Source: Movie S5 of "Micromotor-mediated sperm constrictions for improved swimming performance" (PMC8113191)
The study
The authors capture single bull sperm cells by the head in 3D-printed conical polymer microcaps (about 20 µm long, 9 µm at the wide end), with the flagellum left free, and test how the cap and an external magnetic field affect swimming. One cap design has a wide round cavity, the other a narrow flattened one.

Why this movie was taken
It is part of the measurements of cap motion. Single-panel brightfield view in sperm medium at about 38 °C; no fluorescence. Caps carry a thin titanium/iron/titanium coating on one side only. The polymer is mostly transparent and the metal opaque; a neighbouring cap shadowed part of the coating during deposition, leaving an uncoated patch that serves as a visual mark of cap orientation. The printed clock runs from 0.00 to 10.00 s; no scale bar. Which cap design is shown, and whether a magnetic field is on, is not stated.

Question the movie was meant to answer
How does the cap move and how is it oriented over time, including about its own long axis, as judged from the light and dark pattern on it?

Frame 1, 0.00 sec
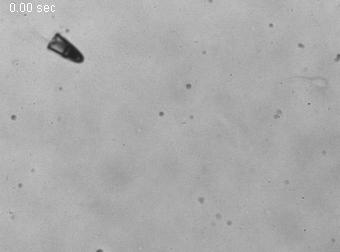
The system is a hybrid swimmer: a bull sperm supplies the motor, and a polymer microcap holding its head is the load. In bull sperm generally, dynein arms along the axoneme burn ATP to slide microtubule doublets, and the resulting bending waves travel toward the tail tip and push the cell head-first. Viscosity dominates at this scale, so the cell coasts essentially nowhere once the beat stops. Free sperm also tend to roll, because the beat is not perfectly planar. A captured head should pass thrust, side-to-side yaw and any roll to the cap, whose extra drag slows the swimmer and damps these motions. The one-sided metal coat makes roll readable, and an applied field could bias the cap's orientation.

Here the cap lies roughly side-on, its closed tip pointing away from a faint thread at the wide opening, probably the captured sperm's flagellum. The head itself cannot be made out inside. The tip half is opaque while a pale window sits near the opening, probably the shadowed uncoated patch facing us, though light through the cavity could contribute. A second, looped flagellum lies far ahead without a clear head. One frame cannot show whether either is beating, or whether the cap is rolling.

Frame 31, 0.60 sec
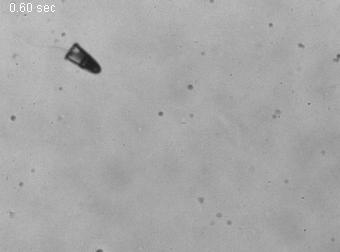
The captured sperm is actively driving its cap: the cap advances closed tip first, roughly along its own axis, by about half its length in 0.6 s (near 17 µm/s if it is 20 µm long). Most background particles barely move, so bulk flow is not carrying it. The flagellum swings from one side of the opening to the other and changes its curve, as expected from a beating tail, and the cap's heading shifts only a few degrees.

Two rotations seem to be under way. The cap turns slowly: its rear window clears to nearly full brightness against one flank by 0.3–0.4 s, then darkens again, while a small bright spot comes and goes at the tip. Inside the window, a dark lengthwise bar appears for a single frame or two at 0.06, 0.20, 0.34, 0.42, 0.48 and 0.56 s. It is probably the captured cell's flat head passing edge-on, so the head appears to turn or rock inside the cap far faster than the cap does. The cap's motion could still be a roll or rocking, because in transmitted light the uncoated patch could be on the near or far wall.

The other flagellum leaves the field by 0.4 s, probably on a faster, uncapped sperm.

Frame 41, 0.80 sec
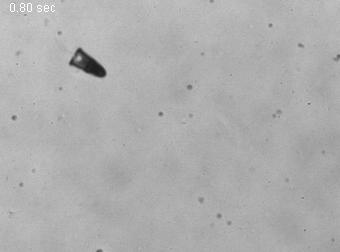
The sperm keeps pushing at nearly the same pace: the cap gains about 3–4 µm in 0.2 s (roughly 17 µm/s if it is 20 µm long), tip first with slight sideways drift and almost no change in heading. The flagellum leans toward one edge of the opening near 0.66 s, swings back by 0.70 s, leans again at 0.74–0.76 s, then starts back. That fits a beat near 10 Hz, but faster beating could be undersampled. A particle beside the tail shifts backward by about 2 µm while distant ones barely move, consistent with the beat driving fluid rearward to balance its thrust on the cap.

The cap's roll is modest here. The pale strip along one flank fades while the bright spot near the opposite edge persists, and the window never clears as it did at 0.3–0.4 s. So the cap probably turned only partway, at an uneven rate; slow rolling and rocking both remain possible. The steady heading alone cannot reveal whether a magnetic field is acting.

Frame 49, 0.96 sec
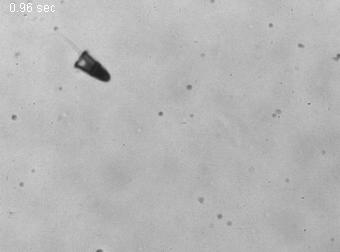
The sperm beats its tail roughly evenly to both sides of the cap's axis, so the sideways forces largely cancel and the cap keeps going tip first, gaining about 3 µm in 0.16 s (close to 20 µm/s if it is 20 µm long). The flagellum leans to one side at 0.82 s, sweeps across to the other by 0.88 s and is back by 0.94 s, about 8 Hz if no strokes are missed. The cap's heading rocks a few degrees with this swing, the yaw expected if the captured head passes its reaction torque to the cap; its drag probably keeps that yaw small. The particle beside the tail is displaced another 3 µm or so backward, again fitting rearward pumping.

The bright spot in the rear window drifts from mid-width toward one flank, and the boundary with the opaque tip half sharpens. This suggests a small roll, far slower than the beat. The window has not regained its 0.3–0.4 s brightness, so a complete turn is still unproven.

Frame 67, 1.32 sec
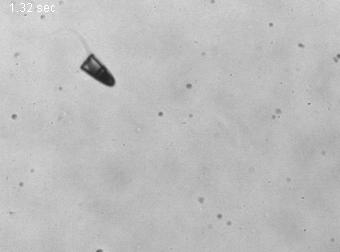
The sperm keeps its cap moving tip first but more slowly, about 3.5 µm in 0.36 s (roughly 10 µm/s if it is 20 µm long). Its flagellum is still beating widely, so a failed motor is unlikely; a change in waveform, surface drag or the cap's own attitude could be responsible. Followed through the interval, the tail reaches one flank near 1.00, 1.08, 1.22 and 1.32 s and the other near 1.06, 1.16 and 1.28 s, a side-to-side swing near 9 Hz. The cap yaws several degrees with the tail, as expected if the captured head passes on the beat's reaction torque.

The cap's slow turn is clearer now: the bright spot shrinks to a wedge at one rear corner while a broader grey panel with sharp edges opens at the other flank. This gradual change suggests slow partial rolling, still not a proven full turn. The particle near the tail moves backward about 9 µm, so the flagellum's near flow, or contact, is driving it.

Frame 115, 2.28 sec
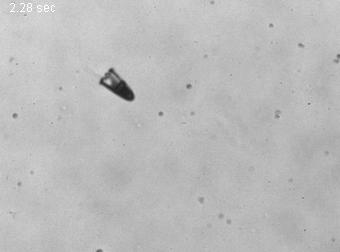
The sperm regains its push: the cap moves tip first at only about 9 µm/s until 1.5 s, then at 14–15 µm/s from about 1.7 s (12 µm in 0.96 s overall, if it is 20 µm long). Its flagellum still changes sides and curvature, and the heading stays within about 10° and ends where it began.

The cap's slow turn is now much clearer. A narrow bright strip along one flank at 1.48 s widens until the rear window is almost fully bright at 1.80 s, with the small tip spot visible again. The strip then narrows and a bright patch grows near the opposite flank by 2.28 s. The window opened against the flank opposite to the one at 0.3–0.4 s, so this view is the mirror image of that clearing. A see-through cap looks mirrored after half a turn, so if the cap is rolling, 1.4–1.5 s is a half turn and a full turn would take about 3 s. Rocking is still possible.

Within the clear window the dark bar keeps flashing, at 1.70, 1.76, 1.84, 1.90, 1.98 and 2.04 s. Edge-on passes about every 0.07 s would mean the head makes about seven turns per second, or rocks as fast, while the cap barely moves.

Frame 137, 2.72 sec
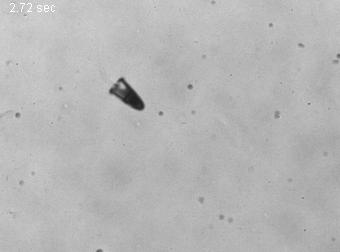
The sperm drives its cap tip first at close to its early pace, about 7 µm in 0.44 s (roughly 16 µm/s if it is 20 µm long). Its flagellum swings widely, reaching one flank at 2.42, 2.52, 2.64 and 2.74 s, which fits a side-to-side swing near 9 Hz. The cap yaws by several degrees during the 2.58 s swing, then recovers.

The cap's bright patch crosses from one flank through mid-width at 2.50 s toward the other by 2.72 s, as a grey panel opens behind it. This crossing runs opposite to the one at 0.80–1.0 s. Either the cap has rocked back, or it has turned on so that the patch now travels on the other wall. The patch is strong at mid-width and fades as it reaches the far flank, just as it did in the earlier crossing; rocking back would replay that crossing in reverse and brighten toward its end. Rolling in one direction, with this as the mirror-image half turn, is therefore more likely. Its cause, beat or field, remains open.

A faint thread now enters well behind the cap, perhaps another sperm's flagellum.

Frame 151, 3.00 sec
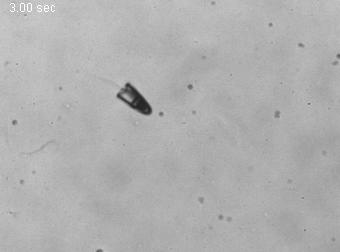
The sperm's side-to-side swing stays near 9 Hz: its flagellum reaches one flank at about 2.74, 2.86 and 2.96 s and the other in between. This beat drives the cap tip first about 4.4 µm in 0.28 s (roughly 16 µm/s if it is 20 µm long), with a brief yaw of several degrees near 2.92 s.

The cap keeps turning slowly: the bright patch narrows to a wedge and fades at one flank while the grey panel broadens and brightens at the other. If 3 s is a full turn, the window should clear near 3.2 s against the same flank as at 0.3–0.4 s.

The thread behind is indeed another sperm, apparently uncapped, swimming at very roughly 100 µm/s. Its head is a pale broad outline in most frames and a short, dark bar at 2.92–2.94 s, so this flattened cell rolls and its head darkens edge-on. The bar's length and darkness resemble the one that flashes inside the cap, which supports reading that bar as the captive's head turning edge-on. The difference in speed fits the cap's added drag, though the two cells may also differ in vigour.

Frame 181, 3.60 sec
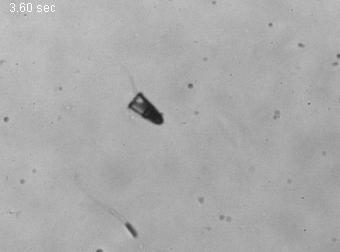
The cap completes what is probably its first full turn. Its rear window clears from 3.10 to 3.40 s with the tip spot visible, against the same flank as at 0.3–0.4 s, about 2.9 s earlier. A small bright patch then appears near the opposite flank by 3.60 s beside a pale strip, as it did at 0.60 s. With the mirror-image clearing at 1.80 s halfway between, this fits slow rolling with a period near 3 s. Dark bars still cross the window about every 0.07 s, so the head inside keeps turning or rocking much faster than its cap.

The captive sperm moves the cap tip first about 8 µm in 0.6 s (near 13 µm/s if it is 20 µm long), with little net change in heading. The tip reaches a particle that stays almost in place as the cap passes over or beside it. Contact drag could contribute to the slightly slower pace, but overlap at different depths is also possible.

The uncapped sperm covers about 60 µm, near 100 µm/s. Its head is again dark and edge-on near 3.08, 3.28–3.32, 3.44 and 3.58–3.60 s and pale and broad in many frames between, consistent with rolling.

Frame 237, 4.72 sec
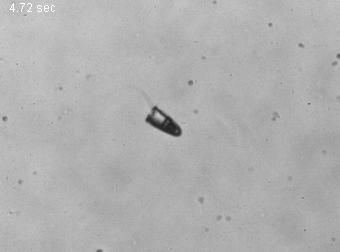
The cap keeps rolling slowly, most likely in one direction. The bright patch crosses the rear window from one flank (3.60 s) through the middle (3.78 s) to a corner wedge (3.98 s), repeating the crossing of 0.60–1.0 s about 3 s earlier and running opposite to that of 2.28–2.72 s. A grey panel then broadens, and the window clears with the tip spot by 4.54–4.72 s against the flank seen at 1.80 s. Each clearing to the next is thus a half turn of about 1.5 s, and one full turn takes about 3 s. At a 9 Hz swing that is roughly one cap turn per 27 swings. The head's dark bar still flashes in the clear window, for instance at 4.60 and 4.68 s, so the head slips within the cap, and only a weak torque reaches the cap's wall. A field cannot be holding the coat in one roll position, but a field along the axis remains possible.

The captive sperm's progress fades from about 14 µm/s to below 5 µm/s near 4.5 s and almost none from 4.54 to 4.72 s, if the cap is 20 µm long, with a few degrees of heading change. Its tail still changes pose, so the motor has not stopped. The earlier slow stretch came near 1.3 s, about one cap turn before, so the pace may depend on the cap's roll position; altered waveform or surface contact also remain plausible. The uncapped sperm swims out of the field by 3.98 s.

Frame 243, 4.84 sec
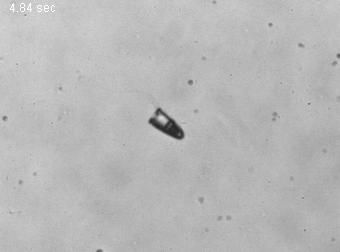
The sperm is pushing its cap forward again, so the stall after 4.54 s was brief and the motor was not failing. The cap gains about 2 µm in 0.12 s (roughly 16 µm/s if it is 20 µm long), tip first along its axis, while distant particles stay in place. The flagellum is hooked toward one flank at 4.72 s, crosses to the other by 4.78 s, straightens along the axis by 4.82 s and hooks back by 4.84 s. That return fits a swing near 8–9 Hz. The straight pose at 4.82 s coincides with a dark bar in the window, so the beat plane is probably seen edge-on together with the flat head; tail and head appear to turn as one inside the cap.

The cap yaws about 5–7° as the tail moves, consistent with the captured head passing on the beat's reaction torque. Apart from brief darkening by the head at 4.74–4.76 and 4.82 s, the window stays clear and the tip spot persists, so cap roll is small, as expected for under a tenth of a turn.

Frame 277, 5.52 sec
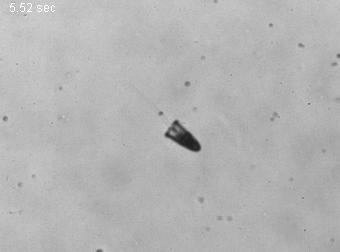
The sperm holds a steady pace again, pushing its cap tip first about 10 µm in 0.68 s (near 15 µm/s if it is 20 µm long), with the heading changed by only a few degrees. The tail lies toward one flank at 4.84–4.96 s, changes pose repeatedly, and is nearly straight behind the cap at 5.52 s, when a dark bar again lies in the window; this fits the beat plane seen edge-on with the head.

A particle, the one the tip met near 3.6 s, emerges beside the opening by 5.18 s and stays in place as the cap leaves. The cap neither carries it along nor visibly slows as it emerges, so firm contact with it is now a less likely cause of the earlier slow stretches; they probably passed at different depths.

The cap keeps rolling: the broad clear window of 4.84–5.0 s narrows to a strip by one flank, and a patch grows at the opposite flank by about 5.4 s and moves inward by 5.52 s as the tip spot disappears. This repeats the stages seen at about 1.9–2.5 s, one full turn of about 3 s earlier.

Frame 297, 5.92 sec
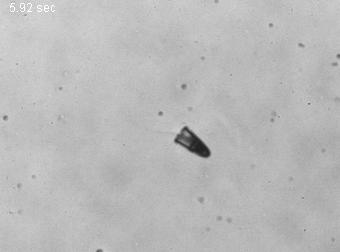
The captive sperm keeps beating and pushes its cap tip first about 6 µm in 0.4 s (near 15 µm/s if the cap is 20 µm long), with only slight heading change. Its flagellum leans toward one flank at 5.86 s and the other by 5.92 s. Two loose particles off the cap's flank drift about 2 µm toward the cap's track, the nearer one also backward, consistent with a swimmer that draws fluid in from its sides. The particle just behind the opening does not move, so it is probably stuck to a surface or at another depth.

The cap continues to roll: the bright patch lies near mid-window at 5.58 s, shifts toward one flank by 5.72 s, and narrows to a wedge beside a grey panel by 5.92 s. These stages match 2.5–2.8 s, about 3.1 s earlier, and cross in the opposite direction to the patch at 3.78–3.98 s, so the turn takes about 3 s and has not slowed. On this timing the window should clear near 6.3 s. The dark bar of the head still crosses repeatedly, as at 5.60, 5.68 and 5.74 s.

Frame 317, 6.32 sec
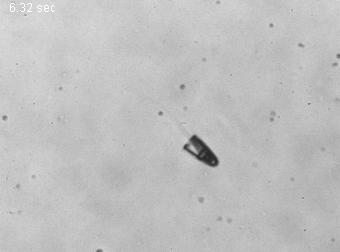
The roll reaches its next clearing: the corner wedge fades, the grey panel brightens, and by 6.18 s the tip spot returns and most of the window is bright against the flank seen at 0.3–0.4 and 3.1–3.4 s. That is about 3 s after the last clearing on this flank, in keeping with one full turn. The dark panel that seems to divide the window at 6.32 s is brief, like those at 6.10, 6.18 and 6.26 s, so it is the head passing edge-on inside the cap rather than a stage of the cap's own turn.

The sperm keeps its cap moving tip first, about 6 µm in 0.4 s (near 15 µm/s if it is 20 µm long). Its flagellum alternates flanks, on one side near 5.92, 6.04 and 6.14 s and on the other between, a swing near 9 Hz. The cap yaws by roughly 8–10° as the tail crosses at 5.98 s, then partly swings back, as expected if the captured head passes on the beat's reaction torque. A loose particle near the opening drifts about 3 µm backward and inward, while the one the tail sweeps past stays put, supporting a stuck or different-depth particle.

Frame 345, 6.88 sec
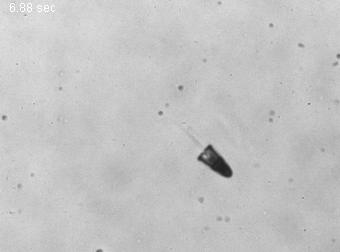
The sperm keeps its cap cruising tip first, about 9 µm in 0.56 s (near 16 µm/s if it is 20 µm long). The flagellum changes flanks repeatedly while the cap yaws by several degrees around a steady mean heading. A loose particle near the tail drifts about 9 µm, mainly backward, while the stuck one beside it stays put, which is good evidence for local tail-driven flow.

The cap's rear window is still mostly clear at 6.42–6.50 s, then closes down to a pale strip with a small patch at the opposite flank by 6.60 s. The patch moves inward by 6.88 s as the tip spot fades. The same stages came near 0.60–0.90 and 3.60–3.85 s, so each full turn of the cap takes about 3.0 s. A dark bar of the edge-on head splits the window at 6.52, 6.60, 6.74 and 6.82 s, at the quick pace seen from the start, so head and cap continue to turn at very different rates.

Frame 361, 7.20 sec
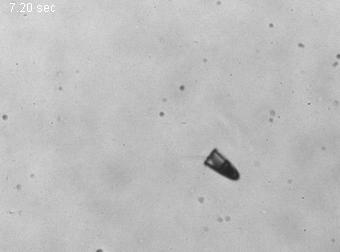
The cap's slow roll keeps going while the sperm pushes it tip first, about 4 µm in 0.32 s (near 12 µm/s if it is 20 µm long). The bright patch slides from mid-window at 6.88 s toward one flank by 6.98 s. It then remains as a corner wedge while a grey panel broadens beside it by 7.20 s. The same wedge, in the same corner, followed the crossings at 0.80–1.0 and 3.78–3.98 s, so successive full turns took about 3 s each. The wedges at 2.72 and 5.92 s lay in the opposite corner and mark the half turns between. The window should clear again near 7.7–7.8 s, against the other flank.

The flagellum leans toward one flank near 6.94, 7.06 and 7.20 s and the other near 7.00, 7.14 and 7.26 s, a swing near 8 Hz. The cap yaws by several degrees early on, then holds its heading. One small particle behind the tail drifts about 3 µm, mainly backward, while its close neighbour stays put, so the two probably lie at different depths.

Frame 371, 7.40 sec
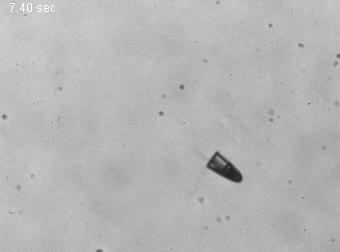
The captive sperm keeps beating but pushes its cap more slowly, about 2 µm in 0.2 s (near 9 µm/s if it is 20 µm long). The flagellum sweeps from one flank at 7.20 s, through the axis at 7.24 s, to the other by 7.26 s, returns near the axis by 7.30 s and is curved again by 7.40 s. A half-stroke in about 0.06 s fits a swing near 8 Hz, so the motor has not stopped. The cap yaws a few degrees during the sweep, drifting slightly sideways. A loose particle behind the tail shifts about 2 µm, backward and sideways, while its stuck neighbour does not, so some tail-driven flow persists.

The roll continues. The corner wedge shrinks while a bright strip appears along the opposite flank by 7.30 s, beside a dark panel, and stays bright at 7.40 s. This repeats the stage near 1.4 and 4.4 s, each shortly before a clearing on that flank, keeping a clearing near 7.7 s plausible, but the window has not yet cleared.

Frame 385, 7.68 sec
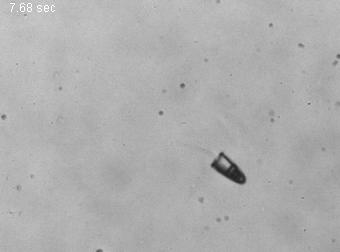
The roll reaches the predicted clearing. The bright strip along one flank widens from 7.50 s, the tip spot returns, and by 7.68 s most of the rear window is bright, against the flank seen at 1.80 and 4.54–4.72 s. Counting from the opposite-flank clearing at 0.3–0.4 s, the cap has made about two and a half turns in 7.3–7.4 s, or about 3 s per turn.

Forward progress stays slow, about 2 µm in 0.28 s (near 7 µm/s if it is 20 µm long), with some sideways drift and a few degrees of yaw. Slow stretches near 1.3, 4.5 and now 7.4–7.5 s come about one cap turn apart, so the cap's roll position probably sets them, perhaps through its one-sided coat, a tilt, or an off-axis head. The flagellum still beats, reaching one flank near 7.54 and 7.64 s and the other near 7.48, 7.58 and 7.70 s, a swing near 9 Hz. It lies almost straight at 7.44 and 7.66 s, when the dark bar of the head also appears, as expected if beat plane and flat head turn edge-on together. The tail leaves the opening near mid-width at 7.44 s but beside one edge at 7.58 s, so the captured sperm has room to move within the cap.

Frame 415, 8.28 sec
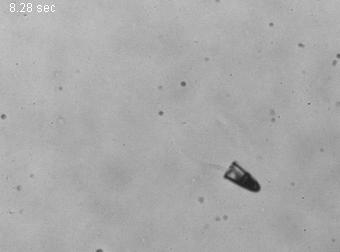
The sperm recovers a steadier push, moving its cap tip first about 9 µm in 0.6 s (near 14 µm/s if it is 20 µm long), with about 5° of heading change. The slow stretch was therefore temporary again. The tail seems to shift gradually from one flank at 7.78 s to the other at 7.98–8.18 s, then back by 8.28 s, but samples 0.1 s apart make a roughly 9 Hz swing look this slow. It leaves near opposite edges of the opening at 7.78 and 7.98 s, strengthening the case that the captured cell has play.

The head is seen well through the clear window. A dark bar or panel interrupts it for about one frame at 7.74, 7.82, 7.88 and 7.96 s, and the window is bright again between. These edge-on passes every 0.06–0.08 s correspond to about seven head turns per second, if the head turns fully, against one cap turn in 3 s. The cap itself does not reverse: the window narrows smoothly to a strip and a patch grows at the opposite flank by 8.18–8.28 s as the tip spot fades, matching about 2.2 and 5.3 s, one and two turns earlier.

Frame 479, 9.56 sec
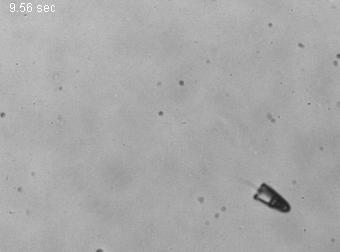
The captive sperm carries its cap to the end of a third full turn while pushing it tip first about 19 µm in 1.28 s (near 14–15 µm/s if it is 20 µm long), with a mild dip near 9.3–9.5 s. The bright patch moves across the rear window to a wedge at one corner by 8.70–8.80 s. Grey panels then replace it, a bright strip opens along the opposite flank by 9.14 s, and the window clears with the tip spot by 9.34 s, staying mostly clear at 9.56 s apart from edge-on passes of the head. This is the flank that cleared at 0.3–0.4, 3.1–3.4 and 6.2–6.5 s, so three turns have taken about 9 s. So the coat is not locked in roll, though the cause of the roll remains unproven.

The cap's heading swings by about 10° and returns, partly beat-driven yaw. The flagellum changes sides throughout.

One loose particle off the cap's flank moves about 4–5 µm backward and inward, with smaller shifts in its neighbours. This fits the flow of a rear-driven swimmer, which draws fluid in from the sides and sends it rearward.

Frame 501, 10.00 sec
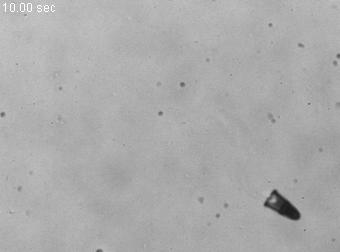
The captive sperm ends the record still pushing its cap tip first, about 6 µm in 0.44 s (near 14 µm/s if it is 20 µm long), with only slight net heading change. Its flagellum is clear along one flank at 9.70 s but faint or lost at 9.64, 9.86 and 10.00 s. Leaving focus would fit a beat plane that turns with the head, though low contrast could also hide the tail.

The cap's fourth turn is under way. The clear window narrows by 9.64 s, a bright patch opens near the opposite flank by 9.70–9.78 s, and it sits further inward by 10.00 s as the tip spot fades. This resembles 6.88 s, one turn of about 3 s earlier. The head's dark bar still passes at 9.58, 9.72, 9.80 and 9.88 s. The cap thus advances along a steady mean heading and turns slowly, while the sperm inside it turns or rocks far faster. Friction from the spinning head and the fluid around it is probably what drags the cap round, though a field's role remains untested.

A particle behind the cap shifts about 2 µm inward with almost no motion along the track, so it shows the sideways inflow but not rearward flow.

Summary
The captured bull sperm is the motor of this swimmer and the polymer cap is its load. In sperm generally, dynein-driven bending waves push the cell head-first and viscosity stops it almost at once when thrust ends. Here the flagellum swings from side to side at about 8.8 Hz throughout and pushes the cap closed tip first from 0.00 to 10.00 s. The cap gains about 137 µm, averaging near 14 µm/s if it is 20 µm long. Two rotations run at once. The cap turns slowly about its long axis, about once in 3 s. Inside it, the flat head flashes edge-on as a dark bar about 14 times per second, or about seven turns per second if it turns fully. Pace drops near 1.3, 4.5 and 7.5 s and recovers each time. The heading yaws several degrees with the tail swing, probably from beat reaction torque. An apparently uncapped sperm crosses at roughly 95–100 µm/s (2.7–4.0 s), its head also turning edge-on as a dark bar. That fits a heavy drag cost of the cap, although the cells may differ in vigour.

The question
The movie answers this well for motion and roll. The cap swims tip first along its own axis with a steady mean heading. Its rear window clears against one flank near 0.35, 3.2, 6.3 and 9.4 s and against the other near 1.8, 4.8 and 7.8 s. The two kinds of clearing are mirror images, as a see-through cap should look after half a turn, and the full pattern repeats after about 3.05 s. So the cap makes about three turns between 0.35 and 9.4 s. The bright patch crosses one way and then the other, as it would on near and far walls. Rocking could also give alternate directions, but the second crossing matches a mirrored half turn better than a time-reversed replay. Handedness is unknown, because near and far walls look alike. The cap resembles the design labelled FRC in the study's companion movie, where the cap also rolls slowly and fast dark bars flash inside; the LRC cap there rolls about once in 0.7 s. A head free to spin points to the wide round cavity, probably. Field state is unresolved.

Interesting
The head and cap are only weakly coupled. Edge-on passes come about every 0.07 s, while the cap turns about 20 times more slowly than the inferred head rotation, so the head probably slips in the cavity and drags the cap round by friction. I am fairly confident of the two rates, less so that the head turns fully rather than rocks. A labelled head imaged fast in wide and narrow cavities would test it.

The tail is straightest when the head is edge-on, so the beat plane seems to turn with the head. A weaker 22–23 Hz component accompanies the 8.8 Hz swing; both would follow from a beat near 16 Hz whose plane turns seven times per second. This is moderate inference at 50 frames per second. High-speed 3D flagellar imaging would settle it. Rolling may matter for the straight path: in free bull sperm, rolling lets an asymmetric beat drive straight swimming [PMC8387022].

The cap slows about once per turn (1.3, 4.5, 7.5 s) while the tail still beats. Roll position probably sets this, through coat, tilt or an off-centre head, rather than a failing motor. Three events are few. Tracking many caps in 3D at controlled heights would test it.

